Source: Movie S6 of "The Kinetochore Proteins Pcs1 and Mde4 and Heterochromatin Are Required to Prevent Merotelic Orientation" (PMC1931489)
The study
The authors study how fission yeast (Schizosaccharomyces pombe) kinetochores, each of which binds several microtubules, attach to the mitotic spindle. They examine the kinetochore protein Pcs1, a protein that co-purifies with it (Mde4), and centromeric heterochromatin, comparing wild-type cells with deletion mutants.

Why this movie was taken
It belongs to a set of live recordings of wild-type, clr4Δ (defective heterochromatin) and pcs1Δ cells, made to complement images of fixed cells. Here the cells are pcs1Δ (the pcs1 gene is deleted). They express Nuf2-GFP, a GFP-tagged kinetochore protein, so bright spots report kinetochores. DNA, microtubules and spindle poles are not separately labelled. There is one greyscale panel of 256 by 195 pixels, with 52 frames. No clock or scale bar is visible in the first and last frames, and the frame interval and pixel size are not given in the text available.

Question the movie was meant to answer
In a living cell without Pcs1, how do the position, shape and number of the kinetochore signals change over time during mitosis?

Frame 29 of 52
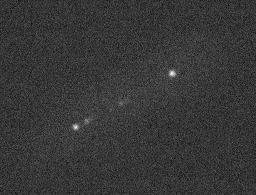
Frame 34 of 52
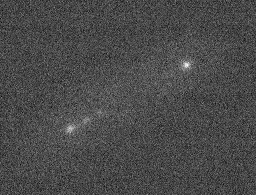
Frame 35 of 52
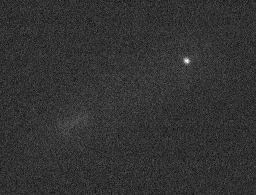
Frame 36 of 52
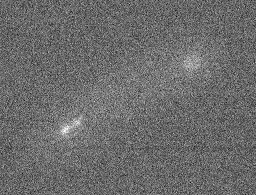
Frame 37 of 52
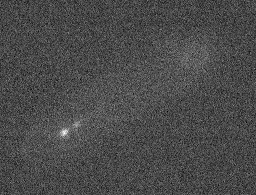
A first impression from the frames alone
Spindle elongation appears to speed up as the central laggard leaves mid-spindle. Seen, measured by eye on the sheets: pole-to-pole distance rises by about the same amount per frame in frames 14-23 and slightly less in frames 23-30. It then rises about 1.5 times faster in frames 31-36 and stays fast to frame 47. In frames 31-34 both clusters are sharp enough to measure. The change falls in the same interval as the central laggard's move toward one pole. The notes call elongation steady and do not report this. Inference: a kinetochore held from both poles may act as a mechanical brake on anaphase B, and losing one side releases it. The reverse is possible: faster sliding could have torn a weak far-pole attachment loose. A planned change in anaphase B rate would need neither.

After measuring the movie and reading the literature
Spindle speeds up as a lagging kinetochore leaves
In one dividing yeast cell without Pcs1, the two kinetochore clusters separate about 1.4 to 1.75 times faster from about the time a stray kinetochore leaves the middle of the spindle, but the films do not show that the stray kinetochore had been holding the spindle back.

The decisive tests are missing: no wild-type cell of the same spindle length, no set of aligned releases, and no cut attachment. What follows is one event in one cell, with one partial repeat.

In fission yeast anaphase, sister kinetochores gather at the two poles while the spindle slides apart. A kinetochore held from both poles can be left between them. The first reader noticed that this pcs1-delta spindle seemed to lengthen faster once its central straggler left, and asked whether the straggler had been a brake.

The speed-up is real in this cell. Pole clusters separate at 3.8 px per frame in frames 14-23, 3.4 in 23-30, 4.8 in 30-34 and 5.9 in 36-47, roughly 0.49, 0.43, 0.62 and 0.76 um/min, with frames 30 s apart. The best break is at frames 31.5-33.5 once misfit frame 35 is dropped. The onset is less certain. Sharp frames alone give a searched permutation p of 0.15, but that test also misses the plain rise in Movie S2 (p = 0.12). The fastest stretch rests on a defocused right cluster. Tilt would need about 3 um of height difference while both clusters were sharp, which is unlikely (inference). The straggler leaves its place between frames 31 and 33, so order cannot be resolved.

The other pcs1-delta cell speeds up from 4.75 to 6.91 px per frame at a shorter length, but 1.5-2 min after its straggler reached the pole. One clr4-delta cell with a lasting straggler slows. These points allow a brake. Several measurements go against it. The wild-type cell speeds up by about a fifth with no lasting straggler, at a shorter length. A second clr4-delta cell also gains about a fifth while its split central straggler stays in place, although a spot near one pole joined that pole at that time. In the first clr4-delta cell the straggler signal resolves with no speed-up, near full length. In S6 itself, elongation stays fast with spots still trailing off the pole.

I put ordinary variation or progression of sliding at 58%, a released brake at 22%, faster sliding tearing the attachment at 12%, focus or tilt at 6% and timing at 2%.

The source paper shows this cell as stills in Figure S8D and discusses recoil on release; I found no spindle-rate measurement. The nearest paper I opened, a review (PMC5192431), links anaphase B to error correction without this timing. Pidoux et al. 2000, whose title names laggards and elongation rate, could not be opened, so novelty stays unsettled. What may be new is only the coincidence in one cell.

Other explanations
1. Merotelic brake released (about 22%). For: near-coincidence in S6 (1 of 1), laggard-then-rise order in S2 (1 of 1, delayed), largest rises in the two pcs1-delta cells, slowing in mmc4. Against: the S2 delay; mild rise in mmc6 with the central laggard in place (though a spot near the right pole joined it at about frame 35-36); off-pole spots persist in S6; wild type speeds up; mmc4 does not at resolution. Untested mechanically.
2. Faster sliding tears the weak far attachment loose (about 12%). For: order unresolved in S6. Against: in S2 the laggard leaves before the rise; S6 steps were lowest (3.0-3.3 px) just before departure.
3. Tilt or focus artefact (about 6%). For: focus is lost on the left at 32 and 35 and on the right from 36, overlapping the rise, and the highest rates rest on a blurred disc. Against: both clusters are sharp in 23-31; hiding 4.8 px/frame there would need about 3 um of height difference (inference). A roughly 1 um difference later changes length by about 1% and would lower the projected speed.
4. Uneven frame intervals (about 2%): Methods and stamped stills agree on 30 s.

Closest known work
Nearest opened:
- PMC5192431 (Anaphase B review; targeted passages). Same: links anaphase B elongation to correcting attachment errors, citing Cimini 2004, Courtheoux 2009 and Pidoux 2000. Differs: no single-cell rate change at release in those passages. Left as possibly new: only the timing coincidence in one cell.
- PMC6391065 (targeted passages). Same: fission yeast elongation velocity. Differs: set by kinesin-6 amount and cell size; no laggards in those passages.
- PMC9018073 (targeted passages). Microtubule growth slows in the nuclear membrane bridge; a laggard-independent influence on the midzone. Differs: searching for lagging or merotelic gave no relevant passage.
Not opened (not found in the searchable part): Pidoux et al. 2000 J Cell Sci, whose title names the effect of lagging chromosomes on spindle elongation rate in fission yeast (title; that it reports slowing is recollection, a lead only), and Courtheoux et al. 2009 J Cell Biol (title). Either may already contain this observation.

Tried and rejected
Uneven timing (30 s stated and stamped). Tilt as main cause (size and sign wrong). The frame 35 drop (misfit of a defocused cluster; interpolated 137.2 px lies on trend). The 34.5 change-point (31.5-33.5 without frame 35). A fixed length trigger for both pcs1-delta cells (7.7 against 6.0 um). My first reading of mmc6 as steady: the two-slope fit (4.29 to 3.92, dBIC -1) missed a dip and mild rise (4.12, 3.64, 4.43). The searched permutation test as evidence: too weak, failing on S2. mmc2 rates (defocused). File labels: mmc4's length and shape suggest Figure S8C and mmc6's spots suggest S8B, so file and legend order may differ; all are clr4-delta.

